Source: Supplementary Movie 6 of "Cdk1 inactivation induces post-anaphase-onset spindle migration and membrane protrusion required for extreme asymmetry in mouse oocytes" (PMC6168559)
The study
The authors film live mouse oocytes, freed from their surrounding somatic cells, through the first meiotic division, which normally yields a large oocyte and a small polar body. They examine how spindle behaviour, the actin cytoskeleton and cell-cycle regulators relate to this unequal division.

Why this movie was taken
It is part of the basic description of the division, using a label for the cortex in place of brightfield views of the membrane. One oocyte is shown in a single panel; no inhibitor is mentioned. Red is UtrCH-mCherry, a utrophin probe that binds F-actin and marks the cortex; green is SiR-Tubulin, marking spindle microtubules. Chromosomes are not labelled. According to the methods, such movies merge a maximum projection of the spindle channel with a single plane of F-actin. Frames are 5 min apart. The printed clock is hours:minutes relative to anaphase-onset, from -00:15 to 01:05. No scale is given for the movie.

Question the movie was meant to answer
How do the cortex and the spindle behave, in shape and position, around and after anaphase-onset?

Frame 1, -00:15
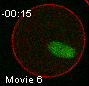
The mouse oocyte is about to divide its homologous chromosomes very unequally, keeping nearly all its cytoplasm and discarding one chromosome set in a small polar body. It has no centrioles, so its meiotic spindle, marked by SiR-Tubulin, is built from many microtubule-organizing centres and lacks the long astral microtubules that position spindles in many other cells. Other work shows that cytoplasmic F-actin, nucleated by formins and Spire, and myosin move the spindle from the centre to the cortex, where signals from the chromosomes, including Ran-GTP, remodel the overlying actomyosin. Because the furrow forms in relation to the spindle, spindle position helps set polar body size. The movie asks how spindle and cortex change together through anaphase.

Fifteen minutes before anaphase-onset, the oocyte is in late metaphase I. The spindle is a compact, broad-ended barrel, about two-fifths of the cell diameter long, with no sign of elongation. It already lies off-centre with one pole toward the nearest cortex, so the division axis is largely set, yet a clear gap separates that pole from the UtrCH-labelled actin. The cortex is round, with no obvious actin cap or bulge; UtrCH is only about a fifth brighter beside the spindle than elsewhere, so any local remodelling is still slight. Chromosome alignment cannot be judged because they are unlabelled.

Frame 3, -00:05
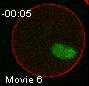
The oocyte holds its spindle in metaphase while the whole structure edges toward the cortex, and the cortex in its path already gains F-actin. Over ten minutes the spindle's centre shifts by only a few percent of the cell diameter. Its inner pole advances more than its outer pole, so the barrel looks slightly shorter. That could be real compaction or a small tilt, which a projection would show as shortening. A narrow gap still separates the outer pole from the cortical F-actin.

So slow a drift fits late actin-based migration, though the frames show no filaments around the spindle that would identify the force. In other work on mouse oocytes, APC/C is already destroying cyclin B1 and securin by this stage [PMC8280194], so the anaphase switch is probably being prepared without visible change in the spindle. The lack of elongation suggests homologues are still held together. The UtrCH-labelled cortex stays round, with no bulge or furrow, but beside the outer pole it becomes almost half again as bright as the rest. In other mouse oocytes, N-WASP and an actin cap build up once the spindle reaches the cortex [PMC3690527]; a chromosome signal has probably begun to act here too, without yet deforming the cell.

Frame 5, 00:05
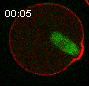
The oocyte enters anaphase, and spindle and cortex change together within five to ten minutes. At anaphase-onset SiR-Tubulin dims by about a quarter at the spindle's middle, while F-actin beside the outer pole, already rising, reaches nearly twice the level elsewhere under a still-round cortex. Five minutes later the middle has refilled and the spindle is longer and slimmer, about 45% of the cell diameter, and the much thicker cortex bulges outward between two inward-bending shoulders. Actin enrichment therefore precedes visible deformation.

APC/C activation has probably freed separase to cut the cohesin linking homologues, letting antiparallel microtubules slide apart. Falling Cdk1 activity probably permits RhoA and myosin contraction, making the shoulders the likely start of a furrow. In other work, chromosomal Ran-GTP promotes Arp2/3-dependent cortical actin [PMC3690527], which could explain the local thickening.

The outer pole stays near the cortex while the inner pole swings and ends nearer the cell centre, so the spindle also rotates, by about 20 degrees. Some of that could be oocyte rotation. A small gap separates pole from cortex, giving no clear sign of direct pushing.

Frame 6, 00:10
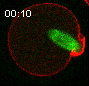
The oocyte turns its cortical bulge into a pocket that takes in the outer end of the spindle, so the polar body begins to take shape. The spindle lengthens to roughly half the cell diameter. Measured against the cell body, its inner pole slips back toward the opposite cortex by 2 to 3% of the cell diameter and its outer pole advances by about as little. The spindle is therefore elongating around a nearly fixed midpoint and has not yet moved outward as a whole. Its SiR-Tubulin signal rises by about half in five minutes while the cytoplasm stays equally dim, so microtubules are probably growing or bundling.

UtrCH-labelled F-actin thickens around the pocket, most heavily on one side of its neck, while the rest of the cortex stays thin and round. That lopsided neck suggests uneven contraction, though a single plane through a tilted ring could look similar. The neck flanks the outer part of the spindle, not its middle, so further outward spindle movement or a shift of the furrow is probably needed to meet the midzone.

RhoA-driven myosin contraction at the neck probably helps push cytoplasm into the pocket. Along the spindle axis, the gap between pole and actin stays about 4% of the cell diameter, so pole and cortex advance together. Pushing by the spindle remains possible, but overlap of a projected spindle with a single actin plane cannot prove contact.

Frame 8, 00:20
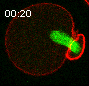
The oocyte now closes the neck of its polar body around the spindle. F-actin first advances from the heavier side of the neck; within the next five minutes it spans the spindle and is dense on the lagging side as well, confirming lopsided ingression. The furrow crosses about a third of the way from the spindle's outer end, compared with roughly a sixth before, so it approaches the midzone. The spindle's inner pole moves outward relative to the cell body, mostly in the first five minutes and with little change in length, supporting advance of the whole spindle through the neck, though furrow shift may contribute.

The spindle stops lengthening, perhaps shortens slightly, and becomes slimmer and brighter, with its narrowest part near the furrow. Its summed SiR-Tubulin signal is now more than twice that at anaphase-onset. RhoA-driven myosin contraction is probably squeezing it while midzone microtubules bundle. SiR-Tubulin continues across the actin line, so the microtubules are not severed; the line may be ring actin above or below the spindle.

The pocket widens on both sides of the spindle, and a gap persists at its outer pole. This argues against direct pushing as the sole cause and suggests that cytoplasm flows in.

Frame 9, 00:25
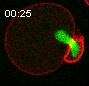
The oocyte pulls its spindle through the closing neck until the furrow grips it near the middle. The neck hardly moves relative to the cell body, while the inner pole moves toward it and the outer segment lengthens. About two-fifths of the spindle now lies in the polar body, up from a third, with total length little changed. This favours spindle advance over furrow shift and makes the two halves of the spindle more equal.

The spindle also bends sharply at the neck and narrows to a waist, with SiR-Tubulin still continuous. RhoA-driven contraction is probably compressing the midzone while the outer half pivots inside the polar body. The polar body itself becomes lopsided: its lobe on the side where the furrow lagged shrinks into ruffled, F-actin-rich cortex, while the lobe on the side where F-actin first advanced extends along the oocyte. Late contraction on the lagging side probably drives cytoplasm into the opposite lobe and turns the outer half with it, although tilting of the polar body through the single actin plane could contribute.

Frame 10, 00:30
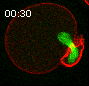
The oocyte tightens its contractile ring around the middle of the spindle, which takes on an hourglass shape. The waist narrows by about a fifth while total spindle length hardly changes, and nearly half the spindle now lies in the polar body. RhoA-driven myosin is probably squeezing midzone microtubules into a compact bundle. SiR-Tubulin still crosses the neck, so a microtubule bridge remains and abscission has not occurred.

The neck and both spindle halves turn together around the cell body, suggesting some rotation of the oocyte or polar body. The outer half turns further, so it also pivots at the waist and keeps a gap from the outer cortex.

F-actin thickens along the wall facing the oocyte, probably where the polar body and oocyte cortices lie together. On the ruffled side, a clearer actin line now runs from neck to outer cortex and bounds the polar body's cytoplasm, with looser F-actin mesh outside it. That mesh may be folded cortex left by uneven ingression.

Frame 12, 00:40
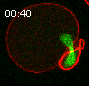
The oocyte pinches its spindle bridge thinner as the polar body rounds up, moving from furrow ingression toward a stable midbody-like connection. The SiR-Tubulin waist narrows by about a quarter over ten minutes and draws into a short stalk in the last five, with F-actin tightest at its polar-body end. RhoA-driven myosin is probably compacting the midzone bundle. Microtubules still cross, so abscission is not evident.

The spindle halves stay about equal in length but diverge: the outer half broadens within the polar body, while the inner half dims by about a fifth. The inner half may be losing microtubules, since bleaching alone should affect both. Both halves turn further around the cell body by similar amounts, so the bend at the waist persists.

The polar body fills from a crescent into an ovoid, suggesting internal pressure or cortical tension evens its shape. Beside the neck, the ruffled F-actin resolves into a small closed lobe, and a faint oocyte cortex appears across from it. This supports folded cortex left by lopsided ingression, though a bleb is possible.

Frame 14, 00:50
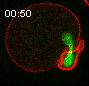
The oocyte holds its two daughters together on a slender microtubule stalk while the spindle halves on either side become more distinct from it. The narrow part of the SiR-Tubulin bridge lengthens slightly and stays continuous through the F-actin-rich neck, consistent with midzone bundling into a midbody. There is still no sign of abscission.

The outer half now tapers into a teardrop, so its earlier broadening did not last. A faint SiR-Tubulin haze spreads around it in the polar body, about twice the level at the same distance from the oocyte's half, probably microtubules or freed tubulin held in the small compartment. The inner half stays dimmer, and the halves come closer to alignment. Microtubules outside the midzone are probably disassembling. In other work, the oocyte's half is rebuilt into a meiosis II spindle without an interphase; nothing here yet shows that.

The polar body's cytoplasm shrinks by about a tenth in the actin plane during the last five minutes, as its wall against the oocyte thickens and blurs inward, through cortical contraction or tilting. The small side lobe stays open at first, then flattens in the last five minutes. A folding cortex or a retracting bleb could both explain this.

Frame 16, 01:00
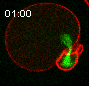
The oocyte narrows its microtubule bridge while the spindle around it loosens, as expected when interpolar microtubules disassemble and a bundled midzone persists. SiR-Tubulin still runs unbroken through the stalk, so abscission is not evident. The inner half dims further, slims and frays at its edge. The outer half stays bright but shortens and fans out toward the polar body's outer cortex, with the fainter haze still around it. Falling Cdk1 activity probably favours this disassembly; the movie does not show a meiosis II spindle forming.

The polar body widens, and its wall against the oocyte sharpens, so the earlier loss of area and fuzziness were probably partly tilting. F-actin shoulders now rise on both sides of the stalk, leaving the tight ring sunk slightly into the polar body. Its cortex is probably rounding up around an anchored bridge. The side lobe reopens, then shrinks to a small ring; this fits a retracting bleb, though a fold moving through the plane remains possible.

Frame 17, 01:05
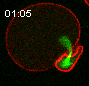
The polar body reshapes its cortex while still tethered to the oocyte by microtubules. The side lobe now opens into its cytoplasm as a finger-like extension along the oocyte, bounded by continuous F-actin, with no actin wall across its base and the polar body's faint SiR-Tubulin haze reaching into it. The lobe therefore belongs to the polar body, and the earlier suggestion that its bleb was retracting no longer holds. Cytoplasm may have refilled it under cortical tension, or an existing connection may have tilted into the single actin plane.

The oocyte's spindle half stays dim and bends away from the stalk, while the outer half shortens and spreads into a bright fan, continuing the disassembly outside the midzone. The stalk lengthens slightly as the actin ring sits farther toward the polar body. SiR-Tubulin weakens on the stalk's oocyte side but is not clearly broken, so the bridge may be thinning without evident abscission. The movie thus ends with a strongly unequal division but no demonstrated final separation, and no recognizable meiosis II spindle.

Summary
The mouse oocyte divides unequally by coupling an off-centre spindle to local actin remodelling. From -00:15 to -00:05 its barrel-shaped metaphase spindle edges toward a round cortex, where F-actin beside the near pole is already rising. At anaphase-onset the spindle's middle dims and this F-actin thickens further; by 00:05 the spindle lengthens and the cortex bulges. The bulge takes in the outer spindle end by 00:10, with a furrow that advances unevenly, while SiR-Tubulin on the spindle doubles. From 00:10 to 00:30 the spindle moves out through the neck until nearly half lies in the polar body, bending and narrowing at the furrow. The waist becomes a microtubule stalk by 00:40 and is not clearly broken at 01:05, while the oocyte's spindle half fades.

In other work, APC/C activity releases homologues and lowers Cdk1 activity, Ran-GTP promotes cortical actin [PMC3690527], and RhoA activates myosin. These probably drive the sequence here, but none was labelled. Neither abscission nor a meiosis II spindle appears.

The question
The movie answers this clearly for one oocyte, but only partly as a general account. Before anaphase-onset the spindle lies near a round cortex that gains F-actin locally without changing shape (-00:15, -00:05). Afterwards the cortex thickens, protrudes and furrows (00:00 to 00:10). The spindle first rotates and elongates around a nearly fixed midpoint, then advances outward: between 00:10 and 00:25 its inner pole moves toward the neck with no further lengthening, bringing the furrow near its middle by 00:30. Actin enrichment thus begins before anaphase-onset, but protrusion and much of the spindle's outward movement follow it. A later study likewise finds that spindle speed rises about eightfold just after anaphase-onset in normal mouse oocytes [PMC7341875]. This movie does not identify the force: the outer pole and cortex advance together across a small gap. A projected spindle over one actin plane cannot prove contact, and tilting may affect apparent lengths and shapes.

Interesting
1. The furrow ingresses from one side and the spindle bends at the neck (00:10 to 00:25). Uneven contraction may pivot the outer half. Confidence is low to moderate, because a tilted ring could look similar and normal oocytes elsewhere furrow symmetrically at the base of the protrusion [PMC7341875]. Three-dimensional imaging of active myosin, with local inhibition on one side, would test it.

2. The oocyte's spindle half fades while the polar-body half stays bright and a faint haze gathers around it (00:30 to 01:05). Microtubules may disassemble at different rates, or SiR-Tubulin may concentrate in the small compartment. I am confident of the difference, and the oocyte half also frays first in another untreated oocyte of the study (Movie 3), but less so of its cause, since depth could contribute. Photoactivatable tubulin would measure turnover in each half, with whole-volume intensities as a check.

3. The polar body keeps a thick F-actin cortex while the oocyte cortex stays thin, and it carries a side lobe that closes, shrinks and finally extends as a finger (00:40 to 01:05). Cortical tension may drive cytoplasm into the lobe. The actin difference is clear, the lobe's origin uncertain. Volumetric imaging and local laser ablation would test shape and tension.

